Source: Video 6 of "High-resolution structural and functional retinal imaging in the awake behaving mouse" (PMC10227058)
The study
The authors hold mice by an implanted headplate above a running wheel, so they can walk, and image the living retina without anaesthesia using an adaptive optics scanning light ophthalmoscope (AOSLO).

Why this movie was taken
It compares ways of digitally correcting image motion in AOSLO recordings. Columns are modalities: confocal reflectance (796 nm; Fig. 5 describes such views as capillaries and nerve fiber bundles), phase contrast (796 nm, offset pinhole; in Fig. 5 a major vessel, a venule) and fluorescence (488 nm excitation; in Fig. 5 a YFP-labeled retinal ganglion cell, Thy-1 YFP mouse). Rows are registration methods: none (raw), frame (each whole frame shifted rigidly) and strip (each frame cut into strips, 32 scan lines wide, each aligned separately to a reference frame). Strips that match the reference poorly are removed from the image. It is not stated whether the columns were recorded together. Raw frames take about 40 ms; playback speed and scale are not given.

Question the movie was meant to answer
How do the position, shape and detail of retinal features compare between no, frame and strip registration in each modality?

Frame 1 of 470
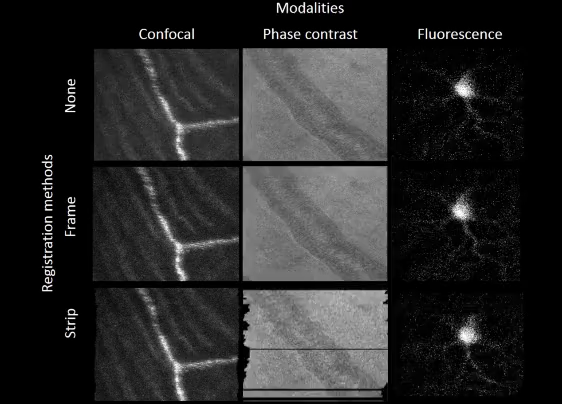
The system is the inner retina of a living, awake mouse, carried by an eye that is free to move. In the confocal view, a bright, branched small vessel, probably a capillary, crosses faint parallel nerve fiber bundles, the ganglion cell axons running toward the optic nerve. In phase contrast, a much wider vessel, probably the venule of Fig. 5, shows dark margins and a grainy lumen, as expected of a column of refractile blood cells. In fluorescence, Thy-1-driven YFP fills a single ganglion cell, whose bright soma gives rise to thin, faint processes; one frame cannot tell dendrite from axon.

The retina itself should barely change shape over seconds. Eye movements, breathing, heartbeat and walking can displace it, and because each image is scanned line by line over about 40 ms, motion during the scan distorts the tissue. The movie tests how much of this each correction removes.

At this moment the capillary fork and the neuron look similar in all three rows, so the eye is probably fairly steady there. The venule's strip image has jagged sides and missing bands, suggesting unequal displacement during the scan, although poor matching in low-contrast tissue could also contribute. Blood flow cannot be judged yet.

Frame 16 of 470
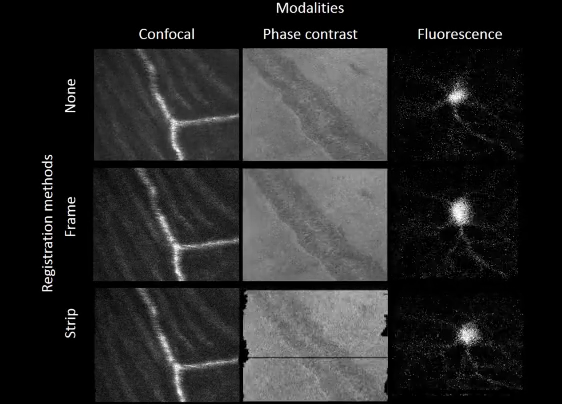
The eye is now clearly moving, carrying the retina sideways and along its surface within single scans. The venule's course kinks in changing places, with both walls bending together. This argues against constriction or dilation, and a wall that truly reshaped would not be expected to come and go so quickly. The kinks survive rigid shifting, but the strip image shows a straighter vessel at the cost of some lost edges and lines, which supports within-scan motion as their cause. That strip image also darkened for a single frame (frame 4) while nearly complete and while the other rows stayed bright, so this is probably display scaling rather than a change in blood.

The capillary fork shifts in the raw view. Its corrected rows have shown only three images so far, each held for about six frames, so their steadiness is not yet a fair comparison.

The ganglion cell's soma looks squat in the raw view, tall after frame correction and rounder after strip correction, as if the eye moved against or with the advancing scan. A rigid shift cannot reshape a cell, so these rows show different moments. The venule's lumen texture changes, as moving blood cells would produce, but flow direction cannot be followed.

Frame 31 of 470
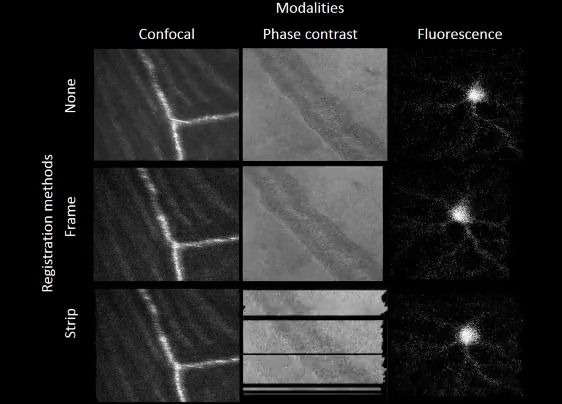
The eye keeps moving, mostly as a back-and-forth jitter on top of a sideways displacement, while the ganglion cell itself shows no real change. In the raw view its soma goes from squat to tall, then slanted, then compact within a few frames, far too quickly and reversibly for cell swelling or remodelling. Frame registration recentres the soma but leaves some changes in its shape; strip registration keeps it nearly round and in place. Several thin processes recur around it in different directions, so many are probably dendrites, though no axon can be identified.

The capillary fork moves less, with only a brief skew at its junction in the raw view, so the recordings may come from different times or differ in magnification.

The venule's width shows no sustained change, arguing against vasomotion. Its strip image, nearly complete a moment earlier, now loses several bands, probably through a brief movement or poor matching. Its streaky lumen keeps changing, consistent with flowing blood cells, but flow direction remains unresolved.

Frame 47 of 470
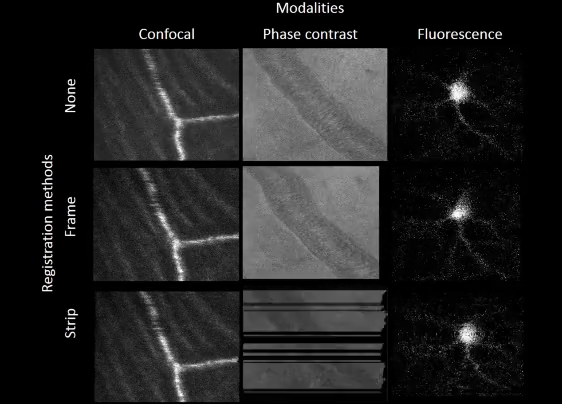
The eye keeps jittering while the retina it carries holds its form, but the ganglion cell's recording has started over. At frame 34 its soma jumped back from its sideways displacement to the opening position and then repeated the opening run of shapes, including the tall, irregular form in the raw and frame rows. That jump is therefore an edit, not an eye movement, and the repeated shapes are not new evidence. After strip correction the soma stays rounder throughout. One long process leaving the soma recurs; it could be an axon or a main dendrite.

The venule, still in its first pass, is shown displaced sideways: the frame-corrected image has had to be shifted far enough to lose one edge. A bend appears midway and soon fades, with both walls moving together and the width roughly unchanged, again favouring within-scan motion over vasomotion. The venule's strip image now loses many bands and dims overall. Because the surrounding tissue darkens too while the other rows do not, this is probably processing or display scaling, not a change in blood content.

Fine oblique streaks in the venule lumen keep changing, as blood cells crossing successive scan lines would produce. The capillary's steeper segment also looks striped, perhaps from passing blood cells, though neither vessel yields a flow direction.

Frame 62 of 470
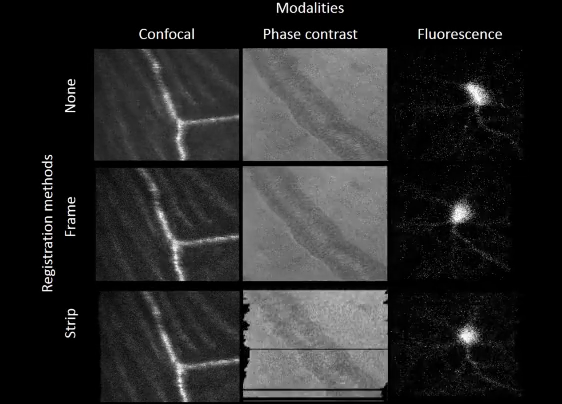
The venule now appears straight and nearly complete after strip correction, but not because the eye settled: its recording has started again from its first image. For most of this interval the eye held the venule displaced sideways, the frame-corrected view kept losing one edge, and the strip image lost up to a quarter of its area. The sudden recentring at frame 62 is an edit, so a return of the eye was not seen. The dimming had already ended one frame after it appeared, which supports processing or display scaling. Over the whole pass, roughly 2 s if each image took 40 ms, the venule's apparent width varied by only about 3% with no trend, so vasomotion is unsupported.

The venule's lumen shows a paler core between darker margins, which could reflect how blood cells are distributed across the stream or simply vessel optics.

The capillary's upper segment has a bright patch beside a dimmer stretch. The corrected rows show it too, although they hold an image recorded far earlier than the raw one. The pattern is therefore lasting, perhaps because that stretch lies slightly out of focus, with finer bars changing on top of it.

The ganglion cell's soma flattened, then became elongated and slanted in the raw view, repeating its first pass, while staying compact after strip correction.

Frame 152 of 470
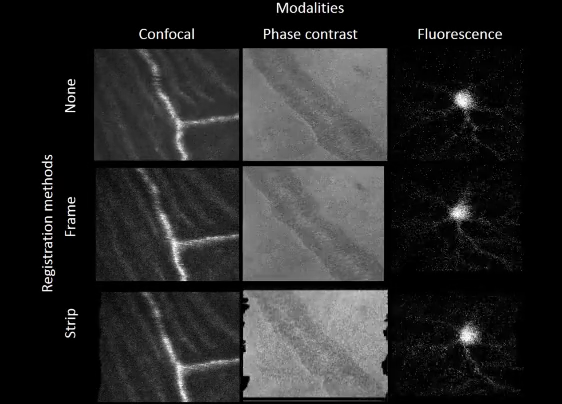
The retina shows no lasting change, but most of this interval replays motion already shown. The venule's recording started again at frame 123 and the ganglion cell's at frames 67, 100 and 133. The capillary's raw recording restarted at about frame 92. Their passes differ in length, roughly 50, 27 and 75 images, so the columns are not one synchronised recording as shown. Structures that look stable through many cycles have been followed only for about 2 s, 1 s and 3 s, if each image took 40 ms.

The venule's strip image lost much of its middle late in the pass and returned nearly complete when the recording restarted. Both walls again bent together without sustained narrowing.

A small dark patch beside the venule recurs in roughly the same place and is briefly drawn out as the eye moves. It therefore probably belongs to the retina, though its identity is unknown.

Dark bars cross the capillary's upper segment while its course holds. Brightness summed across the vessel varies from line to line far more than in the tissue beside it, so small sideways jitter alone is an unlikely cause. Passing blood cells fit better.

The raw soma looked tall or slanted at the same points of each pass and is compact now. Its long process still leaves from the same side, with no visible remodelling.

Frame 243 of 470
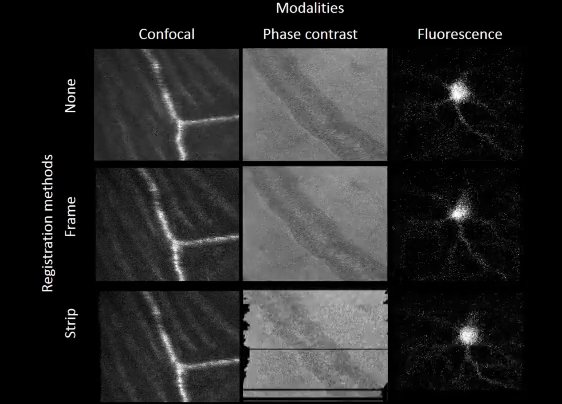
The retina again shows no lasting change, and every column has been replaying. The venule's recording restarted at frame 183 and has just done so again, so the image now is the opening one. Because its three rows are in step at this point, the comparison is fair: the venule bends in its lower half in both the raw and frame rows, while its strip image runs straighter, so the bend is still best explained by motion during the scan. The strip image also darkened at two fixed points of the pass and recovered while the other rows stayed bright. These are the earlier dimmings shown again, not further evidence.

A thin bright edge recurs along one side of the venule, probably light refracted at its wall, and the dark patch beside it is faint now.

The raw capillary image comes from just after the one shown at the previous note, one pass later. Between these neighbouring images, about 40 ms apart, its dark bars changed to bright beads while the course held. So rapid a change suits passing blood cells but does not prove flow. The ganglion cell's soma repeated its tall and slanted shapes in the raw row, yet stayed compact after strip correction, with its long process still in place.

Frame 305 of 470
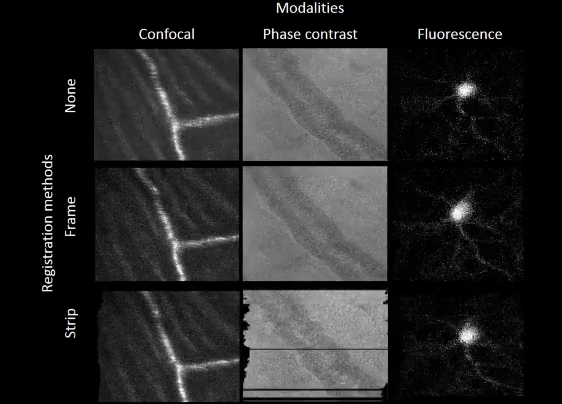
The retina remains in the same state, and the venule's apparent return is an edit rather than an eye movement. Partway through this interval the eye was displaced sideways beneath the venule: the frame-corrected image had to be shifted far enough to lose one edge, and its strip image lost several bands. Both recovered only when the recording restarted at frame 304, so the displacement is seen to begin and persist, but never to reverse. The venule now shows its opening image again, with the same missing lines and jagged edge. Its steady course and width are the same short episode repeated.

The capillary's side branch looks thick and frayed near the fork in the raw row but thin after strip correction. The corrected rows hold an earlier image, so this is not the same scan before and after correction. Still, the fraying is confined to the raw image and follows scan lines, so within-scan motion is likelier than dilation.

The ganglion cell's recording restarted at frames 263 and 296. Its soma is slanted in the frame row and round after strip correction, with its long process unchanged; these rows are also out of step.

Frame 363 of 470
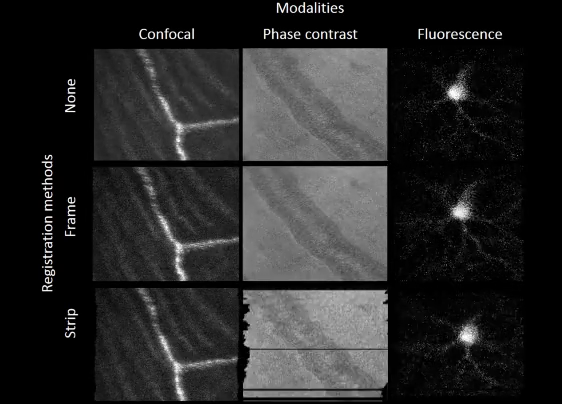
The retina shows no lasting change, and all three columns have now come back close to their opening images. The venule and the raw capillary both restart at frame 363, and the ganglion cell did so at frame 361. The coincidence arises because their different pass lengths happen to meet here. In between, the venule again lost one edge after frame correction and dropped strips, which is the same recorded displacement shown again.

With the capillary's rows briefly in step, its comparison is fair: just below the fork the vessel bends in the raw and frame rows but runs straighter after strip correction. Frame registration cannot remove such a bend because it moves the whole image rigidly. This favours motion during the scan over movement of the vessel itself.

The soma repeated its slanted, tall and compact forms. A fan-like process, probably a main dendrite, now looks drawn out in the raw and frame rows but shorter after strip correction, so there is no evidence that it grew.

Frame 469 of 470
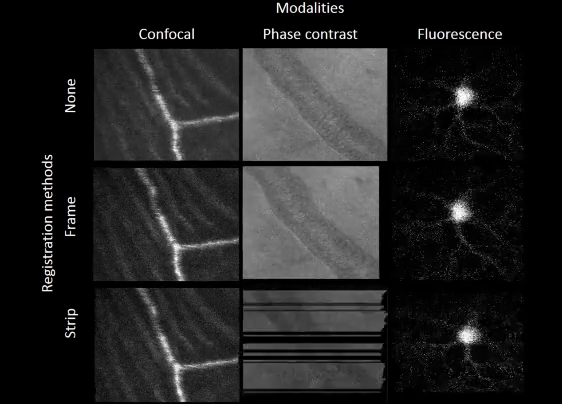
The retina shows no lasting change as the movie ends, and all columns are still replaying. The venule restarted at frame 423, the capillary at about 453 and the ganglion cell at 393, 425 and 458. The venule's strip image has now lost many bands and darkened exactly as at frame 47, because it is the same recorded moment. The raw and frame rows stay bright, so this still argues against a loss of blood, but it adds no new evidence.

The ganglion cell's soma repeated its flattened, tall and slanted shapes in the raw row, yet stayed compact after strip correction, so eye motion remains the best explanation. The capillary kept its fork. Its upper segment kinks in the frame row but runs straighter after strip correction.

Strip correction best preserves the soma's position and shape. For the capillary it straightens kinks and steadies the fork along the slow-scan axis, but leaves some sideways shift. For the low-contrast venule it costs much of the image. Blood cells probably move through both vessels, but neither flow direction nor vasomotion is demonstrated.

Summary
The retina is soft tissue carried by a moving eye in an awake mouse. Because each image is scanned line by line, eye movement both displaces and distorts it. The capillary fork, venule and YFP-filled ganglion cell shift, bend or change outline within one or two images without visible remodelling.

Every column is a loop. The ganglion cell repeats about every 33 movie frames (some 27 images), the venule every 60 (about 50) and the raw capillary every 90 (about 75). At 40 ms per image, stability was seen for only about 1, 2 and 3 s. In each pass the raw soma drifts along the slow-scan axis with rapid jitter, then moves more than one soma diameter sideways. The venule is also displaced sideways from about frame 25. Both abrupt returns are restarts, so neither reversal was seen.

The venule's apparent width varied by about 3% with no trend, so vasomotion is not shown. Passing blood cells probably alter both lumens, but flow direction cannot be followed.

In Supplementary Video 5 the awake vessel wobbles within images while the anaesthetised one barely does. This supports eye motion, rather than vessel movement, as the cause.

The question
The movie answers this well for the neuron, partly for the capillary and poorly for the venule. The raw soma wanders over about two of its own diameters and is elongated up to 1.9-fold. Frame registration recentres it to within about half a diameter but leaves elongation up to 1.6-fold. Strip registration holds it within about a tenth and nearly round (at most 1.2-fold).

The corrected capillary rows show only about the first fifth of the raw recording, holding each image for about six movie frames, so they seem steadier than they are. Over corresponding images, frame registration halves the fork's sideways excursion but not its excursion along the slow-scan axis. Strip registration cuts the latter to about a third, leaves a similar sideways shift, and straightens bends (363).

Frame registration leaves the venule bent (243). Strip registration straightens it when matching succeeds, but loses up to a quarter of the image late in the pass and twice per pass dims it for one frame. Rows are often out of step, so many side-by-side comparisons are not of the same scan. Fine processes stay faint in single frames, so improved detail is not established.

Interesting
1. The soma's raw position combines slow drift, rapid jitter and a sideways displacement. Supplementary Video 8, which scans one line repeatedly across a similar vessel, labels a breathing-rate peak (240 per minute) and tremor-like motion at 30–200 Hz. Tremor that fast acts within a 40 ms scan and probably causes much of the distortion; slower breathing and eye movements could displace whole images. I am confident of the motion, less so of each cause here. Recording the unlooped retina with breathing, heartbeat, wheel motion and pupil position would separate them.

2. Dark bars come and go across the capillary's upper segment, changing between neighbouring images (152, 243). Brightness summed across the vessel varies too, so small sideways jitter alone is unlikely, although a lasting dim stretch there probably reflects focus. Passing blood cells are plausible: in other mouse retinas single cells appear as bright streaks in confocal images, but 25 Hz frames are too slow to measure their speed [PMC6516827]. My confidence is moderate. Repeatedly scanning one line across the capillary would test it.

3. The venule shows a paler core between darker margins, and a similar core persists through the half-second line scan in Supplementary Video 8. Blood cells may be steadily distributed across the stream, or the curved vessel may refract light. My confidence is low. Changing the pinhole offset direction and comparing with fluorescent plasma or labelled red cells would distinguish these.

